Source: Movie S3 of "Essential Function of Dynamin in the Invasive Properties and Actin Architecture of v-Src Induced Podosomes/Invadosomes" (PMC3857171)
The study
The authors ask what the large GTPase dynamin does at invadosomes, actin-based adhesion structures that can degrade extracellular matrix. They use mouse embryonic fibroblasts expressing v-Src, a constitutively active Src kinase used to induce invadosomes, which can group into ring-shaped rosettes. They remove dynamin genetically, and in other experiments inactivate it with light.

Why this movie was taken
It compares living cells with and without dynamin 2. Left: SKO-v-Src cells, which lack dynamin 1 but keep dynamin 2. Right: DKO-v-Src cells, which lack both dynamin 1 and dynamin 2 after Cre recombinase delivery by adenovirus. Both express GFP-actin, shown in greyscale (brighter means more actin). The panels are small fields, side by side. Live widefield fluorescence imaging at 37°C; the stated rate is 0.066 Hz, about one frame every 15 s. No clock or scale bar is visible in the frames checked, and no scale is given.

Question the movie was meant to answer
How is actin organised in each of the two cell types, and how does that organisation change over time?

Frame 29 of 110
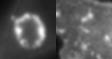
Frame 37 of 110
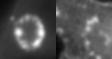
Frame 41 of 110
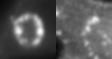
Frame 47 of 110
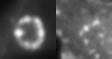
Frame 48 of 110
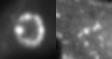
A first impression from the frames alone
The most persistent actin unit moves inward, dissolves, and its flank is rebuilt further out. Seen: from about frame 29 to 94 the long-lived spot comes steadily closer to the opposite flank, with the gap between them shrinking by roughly a third by eye. The spot then spreads and fades at frames 94-97, and actin recondenses lower and further outward by frames 100-104. Because the distance is within the ring, common drift cannot explain it. Known: rosettes typically widen by outward assembly and inward loss. Inference: a stable unit may be pulled inward or add actin on its inner side until it fails, so much of the narrowing may come from one flank instead of equally from all sides.

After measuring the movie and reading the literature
An invasive actin ring narrows mostly from one side
In one actin ring of a Src-transformed cell, the side carrying the longest-lived bright spot moved inward by about a quarter to a third of the ring's width while the middle of the opposite side stayed put; the spot then smeared out, and part of that side reappeared slightly and only briefly further out.

What could not be tested comes first. This is one ring, one bright unit and one fade. Unlabelled GFP-actin in widefield cannot separate a unit sliding inward from one losing actin outside while gaining it inside. No other movie of the five opened offered a comparable unit.

Invadosome rosettes are usually described as widening, with assembly outside and loss inside (source paper). The rosette here narrows, and unevenly. From frame 25 to 94 the left side came in by about 6 pixels while the middle of the right side did not move. The gap in the spot's row fell by 32%. Drift cannot do that. A dim spot outside the ring also stayed in place horizontally to frame 58, but I have no equally good mark later.

Several results limit the first account. The right side is fixed only at mid-height and below; its upper part came in by about 2.5 pixels, so some 78% of the gap loss belongs to the spot. The spot stood still until about frame 44 and paused at 55-74. The bottom retreated before the left, and the top later. The fade is real but moderate, and a similar dip at frame 60 passed without dissolution. The outward return exceeds earlier fluctuation at two of five heights, by 2.3 and 1.1 pixels at the outer edge. The crest moved only about 1 pixel and came back by frames 103-110. A dim arc already lay there.

Does the unit move by itself? Its outer and inner edges advanced similarly, 6.3 and 5.3 pixels, which speaks against growth on the inner side alone. After frame 75 it gained about 5 pixels on the arc beneath it. But it also climbed along a flank that was tilting, so independent movement is a hint, not a finding. I favour asymmetric shrinkage and tilting, with the unit going along, at about 75%; the force behind it is inferred only.

In other movies, one of five (S9) shows one-sided narrowing, with a cell-edge mark moving the other way. Its top edge moved outward meanwhile, so part is displacement. S2 loses one side and grows on the other, without a drift control.

The source paper's Fig. 1B shows one-sided loss without comment. The nearest paper opened, PMC5765046, reports one-sided indentation, movement and fission of Src rosettes and proposes polarized myosin contractility. What is left as new is one tracked unit in one ring, without fission: a new case of a known kind.

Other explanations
(a) Coherent unit slid or pulled inward, e.g. by actomyosin. For: outer and inner half-maxima both advance, 6.3 and 5.3 px, width 7.7 to 6.7; late gain on the arc; polarized myosin II contractility is proposed for such rosettes. Against: no speckles or photoactivation; no second unit. About 35% as driver within the main explanation. (b) Inner assembly balanced by outer loss on that flank: looks the same; about 45% as driver. (c) Inner-side addition alone: about 5%, since the outer edge advances as much. (d) Drift or whole-ring translation as cause of narrowing: excluded, the right mid-flank is fixed. (e) Focus or display scaling: cannot move one flank; about 5% for the fade. (f) Cell-edge retraction at lower right (edge y about 57 to 49-51 by frames 46-51): coincides with the bottom's retreat, but lies on the wrong side to push the left flank right; about 15% as contributor. (g) Tangential slide of the bright peak along a tilting flank, giving apparent inward travel: the spot climbs ~4 rows; probably contributes to the late gain, but cannot give all of it, as the crest at fixed row 30 also moves 17.8 to 23.2.

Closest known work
Nearest: PMC5765046 (opened, passages). Src-fibroblast rosettes become concave on one side, move and divide; polarized myosin II contractility is proposed. Same: one flank indents in the same structure. Left as new: following one bright unit inward against a fixed mid-flank, without fission; n = 1. PMC5062568 (opened): podosome clusters translate by formation in front and dissolution behind, without individual podosomes moving; here a unit itself appears to move. PMC5773524 (opened): invadosome cores and adhesion rings are motile in Src cells, measured by area overlap, with no inward direction given. PMC4382279 (opened): repeats the outer-assembly, inner-loss model. PMC9678364 (abstract only): simulated actin rings from treadmilling against myosin. PMC149981 could not be opened.

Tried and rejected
Steady motion from frame 29: rejected. Right flank fixed at all heights: rejected by my own later test, true only at rows 30-38. Lasting outward rebuild: rejected. Outward return as noise: rejected at rows 30 and 34 only. Drift: rejected for the narrowing. Focus loss: unlikely. Inner accretion alone: unlikely. Other units as controls: the right spot stays at x 40-41 over frames 25-45, but the upper-right track hops to the right flank near frame 80 and was dropped. Spot contrast at frame 78 (0.93) treated as a bad measurement. S1 box after frame 88 merges a neighbour and was ignored.

